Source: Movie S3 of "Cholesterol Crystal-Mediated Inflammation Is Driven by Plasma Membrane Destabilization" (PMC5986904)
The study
The authors ask how small cholesterol crystals interact with the plasma membrane of mouse macrophages, using bone marrow-derived macrophages (BMDM), atomic force microscopy (AFM) and cell-free membrane vesicles.

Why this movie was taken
It is the empty-tip control in a series in which an AFM cantilever, bare or carrying a cholesterol crystal, a silica crystal or a latex bead, is held on a giant plasma-membrane vesicle (GPMV). GPMVs were made by PFA treatment of biotin-labelled BMDM from GFP-transgenic mice and anchored to streptavidin-coated glass. They contain GFP from the cell, shown in grey (488 nm excitation); no separate membrane marker is described. Single panel. The first frame looks like transmitted light, with a large triangular shape that is presumably the cantilever; the last is fluorescence on black. Which vesicle is touched is not labelled, but the tip points at the lower right one. The printed clock runs from 00:00:00 to 01:32:00; the stated interval is 30 s, but the file has only 61 frames, many repeated. Scale bar 10 µm.

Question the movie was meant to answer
Does the GFP fluorescence of a vesicle change over time under contact with an empty tip, and if so, how and when?

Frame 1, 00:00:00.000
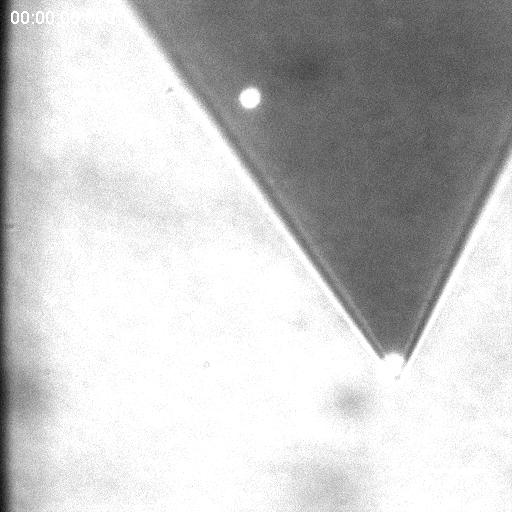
The system is a pair of giant plasma-membrane vesicles, pieces of macrophage surface that blebbed off under PFA and sealed around some cytosol. Each keeps native lipids and membrane proteins but, as is known for such vesicles, lacks the cortical actin network (PMC5579168) and has no metabolism to drive endocytosis or active repair. Biotin on the membrane holds them to the streptavidin-coated glass. GFP from the donor cell is trapped inside. At about 27 kDa, soluble GFP should not cross an intact bilayer, so its retention reports that the membrane is sealed, although fixative may have crosslinked some of it. Sealing cannot be assumed: in PFA/DTT vesicles from endothelial cells, 10 kDa dextran entered many of them (PMC5751824).

The bare tip tests what mechanical load alone does to this membrane. A rupture or large pore should empty the pressed vesicle quickly, a small leak more slowly, while photobleaching should dim both vesicles gradually. The untouched one is therefore a useful internal reference.

At time zero, the vesicle beneath the cantilever body is round and bright, as expected for a GFP-filled sphere. The second lies at the cantilever's apex and is probably the one being pressed; only part of its outline shows against the transmitted light. Both are saturated in this view, so neither GFP level nor its evenness can be read, and contact itself cannot be confirmed here.

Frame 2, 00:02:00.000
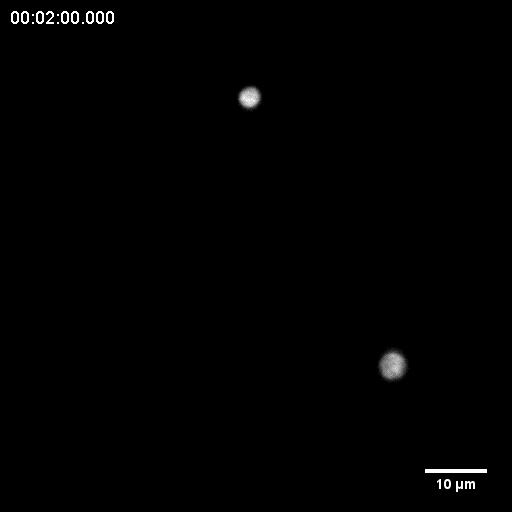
Both vesicles are holding their GFP two minutes in, so neither has suffered a wide, lasting rupture that emptied it. With the transmitted light gone, the vesicle at the former position of the cantilever's apex can now be read: it is round, about 4.5 µm across, and filled throughout, as expected for GFP in the lumen rather than bound at the rim. The other is about 3.5 µm across and somewhat brighter. Both have stayed in place, consistent with their biotin-streptavidin anchoring.

In so small a volume, mobile GFP should escape within seconds to tens of seconds through a stable pore tens of nanometres wide, so retention argues against such a hole if contact had already begun. The dimmer signal at the apex is not evidence of leakage: the vesicles may have sealed around different amounts of GFP or sit differently in focus. The change in illumination prevents comparison with time zero, making this frame the first usable GFP baseline.

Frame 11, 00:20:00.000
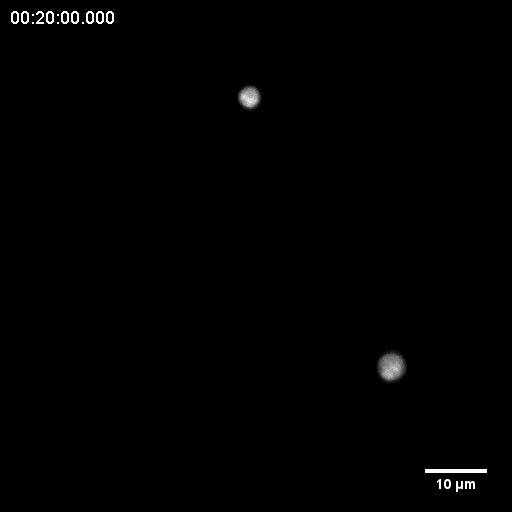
Both membranes still hold their GFP after 20 minutes, so neither has opened a lasting hole large enough to empty the lumen. The apex vesicle, probably the pressed one, keeps its round outline and diameter, and its brightness has not fallen relative to the reference vesicle. That extends the earlier evidence against rupture to slower leakage: on a rough diffusion estimate, a stable pore about 10 nm wide, roughly twice the width of GFP, would have released a third or more of mobile GFP from so small a volume by now. A pore only just wider than GFP would pass it so slowly that it could still be missed, as would a brief, resealed defect, passage of ions and small solutes, or any leak if the GFP were largely crosslinked.

The apex vesicle has crept steadily by roughly 0.3 µm, partly away from the cantilever body, while the reference stayed put, which argues against simple drift of the whole field. The tip may be nudging it, or its tethers may be giving slightly; the movement is too small to prove contact. Any dimming shared by the two is slight, so bleaching has been modest.

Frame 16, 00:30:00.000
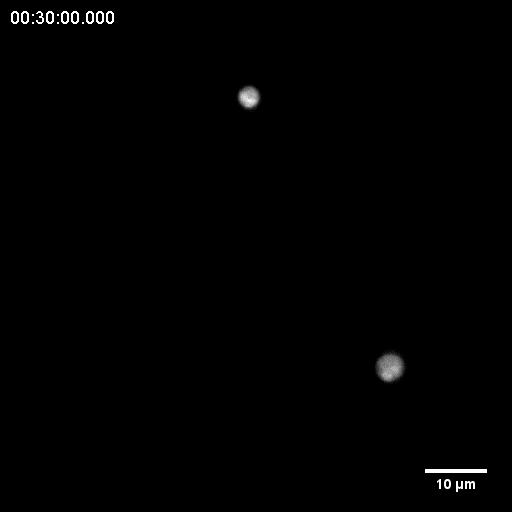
Both vesicles remain sealed to GFP at 30 minutes. The apex vesicle, probably the pressed one, is still round and about 4.5 µm across, and any further dimming is slight and not clearly separable from flicker or bleaching. With no sudden loss at any point in this interval, the membrane seems to tolerate whatever load the bare tip applies without opening a lasting GFP-sized pore.

The apex vesicle keeps creeping, by roughly another 0.2 µm, while the reference moves much less. Its tethers are therefore holding but perhaps yielding slightly, or the tip is drifting and dragging it; contact is still unproven.

GFP looks somewhat brighter in places inside both vesicles, and the pattern persists between frames. Free GFP would even out across this lumen within about a second, so a lasting patch could have meant PFA-crosslinked protein. In the apex vesicle, however, the pattern stays put while the vesicle slides under it, which points to uneven illumination rather than a deposit fixed inside. The patches are therefore no evidence that the GFP is immobile, nor do they prove that it is mobile.

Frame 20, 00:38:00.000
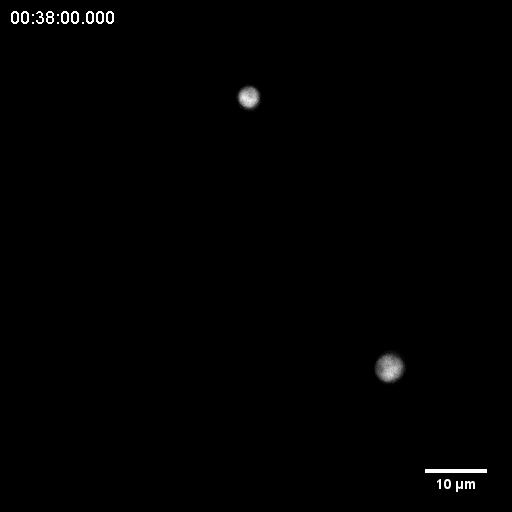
Both vesicles are still sealed to GFP at 38 minutes, with no step or steady loss. The apex vesicle, probably the pressed one, stays round and about 4.5 µm across, and its GFP signal is about 8% brighter than at 30 minutes, with the reference up by about 4%. A vesicle with no protein synthesis cannot make more GFP, so this rise most likely reflects a small change in focus, height or illumination. It also shows that the slight dimming noted earlier lies within that variation and should not be read as leakage.

The apex vesicle is still creeping at nearly the earlier rate, by about 0.15 µm in these eight minutes, and has now moved about 0.7 µm in all, against about 0.13 µm for the reference. Field drift can account for only a small part. Tethers that give a little under load, or a tip that drags the vesicle sideways, would both fit; it has not detached.

The uneven brightness inside it still follows the field rather than the vesicle, which again favours uneven illumination over a crosslinked deposit.

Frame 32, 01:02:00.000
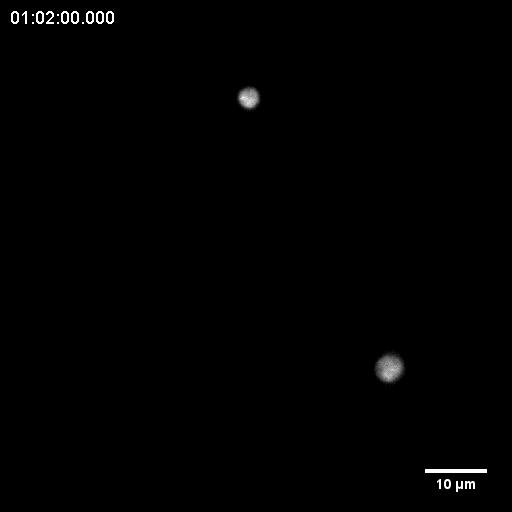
Both vesicles remain sealed to GFP past one hour, with no sustained, selective loss from the apex vesicle, which is probably the pressed one. Both were still near their starting brightness at 60 minutes; at 62, the apex vesicle is about 8% dimmer and the reference about 15% dimmer. So abrupt a change, larger in the vesicle the tip probably does not touch, points to a focus or illumination shift rather than leakage or gradual bleaching.

The apex vesicle keeps its round outline and diameter of about 4.5 µm, so there is no sign of collapse or lateral spreading, although flattening along the viewing axis could be missed. Its creep ended at about 42 to 44 minutes and it has since held within about 0.05 µm, so its tethers are holding and any drag from the tip is now balanced.

The margin of the apex vesicle facing the cantilever body has begun to soften: its GFP now fades over about 0.8 µm there, against about 0.65 µm before 38 minutes, while the same side of the reference is unchanged. A slight tilt, a rise of that side out of focus, or a shallow deformation by the tip could each do this; optical disturbance by the cantilever is also possible.

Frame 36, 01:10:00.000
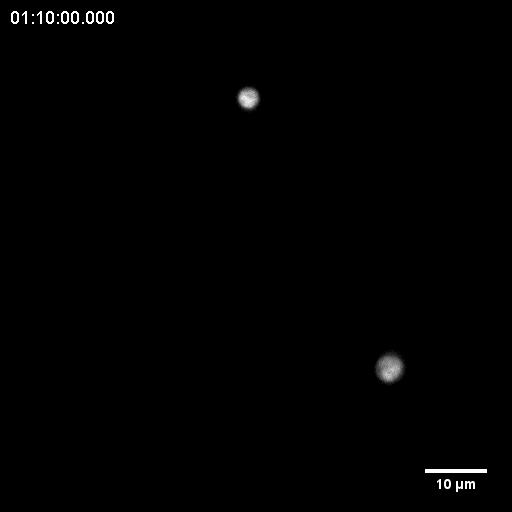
The two vesicles remain sealed to GFP from 62 to 70 minutes, with no step loss and no steady decline in the apex vesicle, which is probably the pressed one. It stays round and about 4.5 µm across, and moves by no more than about 0.1 µm, so its tethers still hold under whatever load the bare tip applies.

The reference vesicle brightens by about 10% and the apex vesicle by a few percent. Bleached GFP mostly does not recover and these vesicles cannot make more, so the shared dimming at 62 minutes came from focus or illumination, not from bleaching or leakage.

The softer margin of the apex vesicle, on the side of the cantilever body, persists and is slightly wider, at nearly 0.9 µm, whereas the reference keeps a sharp edge. Because only one vesicle changes, a focus shift of the whole field is unlikely. A local tilt or rise, a shallow dent, or light disturbed by the cantilever above it remain possible, and none of them requires a leak.

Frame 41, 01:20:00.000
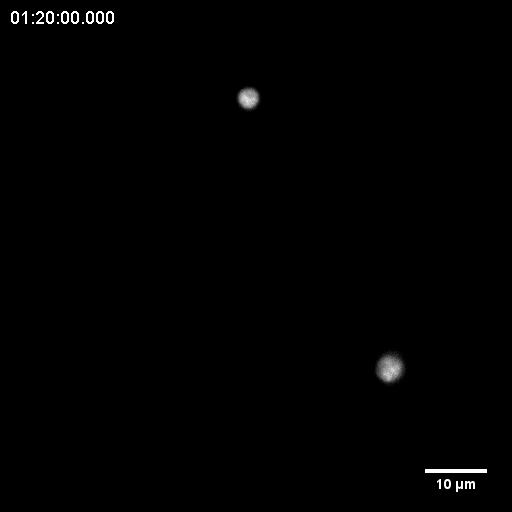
Both vesicles remain sealed to GFP at 80 minutes, and neither shows a sustained decline. The apex vesicle, probably the pressed one, keeps its signal and its diameter of about 4.5 µm, and has shifted back and forth by only about 0.1 µm, so its membrane and tethers still bear whatever load the bare tip applies.

The reference vesicle is about 10% dimmer than at 70 minutes, but it was still at its usual brightness at 78, so the change came within two minutes. Because the tip probably does not touch it and its outline is unchanged, a small focus or illumination shift is likelier than leakage or bleaching. This also sets a practical limit: an equally small loss from the apex vesicle in one frame could not be attributed to contact.

The fainter margin of the apex vesicle stays on the cantilever side and is still widening, to about 1 µm, so it is a slow change in this vesicle rather than flicker. A gradual tilt or rise out of focus could explain it, as could a slowly changing deformation under the tip, but without a membrane marker or height data these cannot be separated.

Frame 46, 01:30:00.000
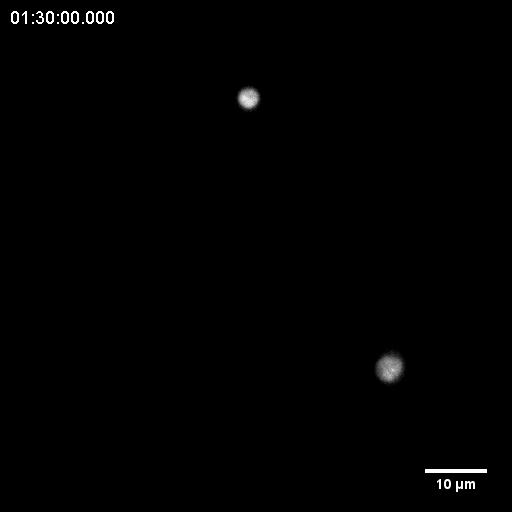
Both vesicles still hold most of their GFP at 90 minutes, with no abrupt loss. The apex vesicle, probably the pressed one, looks about 6% dimmer than at 80 minutes while the reference looks about 10% brighter, so uniform bleaching or a field-wide drop in illumination cannot account for both. A small tilt or focus difference could, and the apex vesicle's dip is close to the flicker between neighbouring frames. A very slow leak is not excluded, but a lasting pore that freely passed GFP should have drained this volume long ago.

The apex vesicle stays about 4.5 µm across and in place, so its tethers show no sign of fatigue. Its fainter margin is now about half as wide again as in the first half hour, and a faint skirt of signal reaches toward the cantilever body, while the reference keeps a sharp edge there. Something local to this vesicle is therefore changing slowly: a tilt, a rise of that side, or a deformation under the tip are all possible, and a progressive dent cannot be ruled out. For this one vesicle, if the bare tip was in contact, mechanical load alone produced no abrupt GFP loss over 90 minutes.

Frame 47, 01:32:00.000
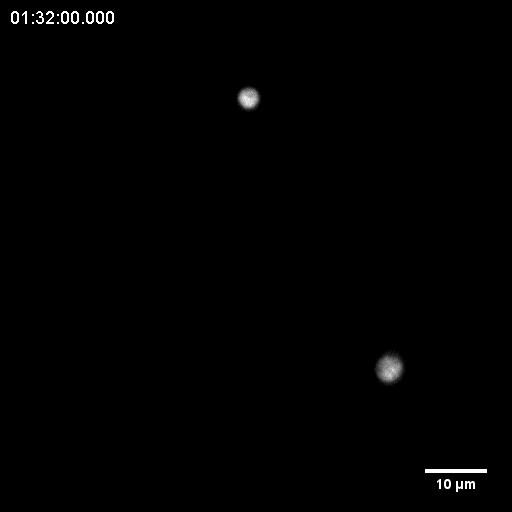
Both vesicles are still sealed to GFP at 92 minutes, with no step in the last two minutes. The apex vesicle, probably the pressed one, stays at the slightly lower level it had at 90 minutes, so this frame does not show whether that dip was flicker or the start of a small decline. It remains about 4.5 µm across and in place, and its margin toward the cantilever body is still soft.

Across 92 minutes, the apex vesicle shows no abrupt loss. Averaged over many frames it has dimmed by about 6%, the reference by about 2%; the difference, about 4%, barely exceeds its uncertainty. Because the vesicle has moved through uneven illumination and its margin has softened, optics can explain so small a change, although a very slow leak cannot be excluded. The simplest reading is that the membrane tolerates the bare tip without opening a lasting pore that freely passes GFP. That makes it a useful baseline for the crystal and bead recordings, but it rests on one vesicle, contact was never visible, and ion-sized or briefly open defects would escape this assay.

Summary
Two giant plasma-membrane vesicles from macrophages, tethered to glass through biotin and streptavidin, each enclose GFP from the donor cell. GFP is too large to cross an intact bilayer, so retained signal suggests a membrane sealed to proteins of that size. At 0 min the cantilever's apex lies over the larger vesicle, probably the pressed one; the other serves as a reference, and saturation prevents a GFP reading. From 2 min to the end at 120 min both stay filled and nearly round, about 4.5 and 3.5 µm across. Frame-to-frame changes of up to about 15% go both ways and resemble focus or illumination shifts. The apex vesicle creeps about 0.7 µm by 44 min, holds until about 98 min, then moves another 0.2 µm. Its margin toward the cantilever body softens slowly from about 38 min on. The simplest reading is that the tethers hold and the bilayer bears any load from the bare tip without opening a lasting pore that freely passes GFP. That is informative because vesicles made with crosslinker have little spare membrane and, in other work, ruptured at about 3% area strain (PMC8564416), so any stretch here was probably smaller.

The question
Under presumed contact with an empty tip, the vesicle's GFP shows no sudden drop at any time from 2 to 120 min. Over two hours it dims by about 8%, the reference by about 3%; the excess of about 5% is gradual, starts at no clear time, and may be optical. In the paper's crystal recording, the vesicle at the cantilever's apex loses about 70% of its signal between two frames 30 s apart and over 80% within minutes, while its neighbours keep about 90% or more. The assay can therefore show rupture, and at least in that vesicle most GFP was free to leave. In the silica recording the vesicle at the apex keeps nearly all its signal for two hours; in the latex recording it dims to about 70%, along with its neighbours. The movie answers the question for large, lasting pores. It rests on one probable test vesicle, contact and force are not shown, and the 0 min frame cannot serve as a GFP baseline. The related cell recording is described as constant height, so if that held here the load could have eased as the vesicle moved. Losses of a few percent, brief resealed pores and ion leaks would be missed.

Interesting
First, in the apex vesicle the GFP edge facing the cantilever body widens from about 0.65 µm before 38 min to 1.0 µm at 80 to 92 min and 1.1 µm at the end, while the same edge of the reference stays near 0.5 µm. This could be a slow tilt or rise, a growing deformation under the tip, or optical disturbance from the cantilever. The change is clear, its cause is not; a membrane dye with z-stacks, taken before and after lifting the tip, would separate these.

Second, the apex vesicle creeps, holds, then moves again late, while the reference shifts only about 0.25 µm in two hours, so shared drift explains a minor part. Tethers may yield in steps, or the tip may drift and drag it. Confidence is moderate that the motion is local, low on its cause; fiducial beads, recorded force and varied biotin density would test it.

Third, the bright patches inside the apex vesicle stay fixed in the field as the vesicle slides, so they are probably uneven illumination and not crosslinked GFP. The smaller vesicle is brighter throughout, which could reflect GFP concentration, illumination or focal height. FRAP on the same vesicles would show how much GFP is mobile, and so how sensitive the leak test is.

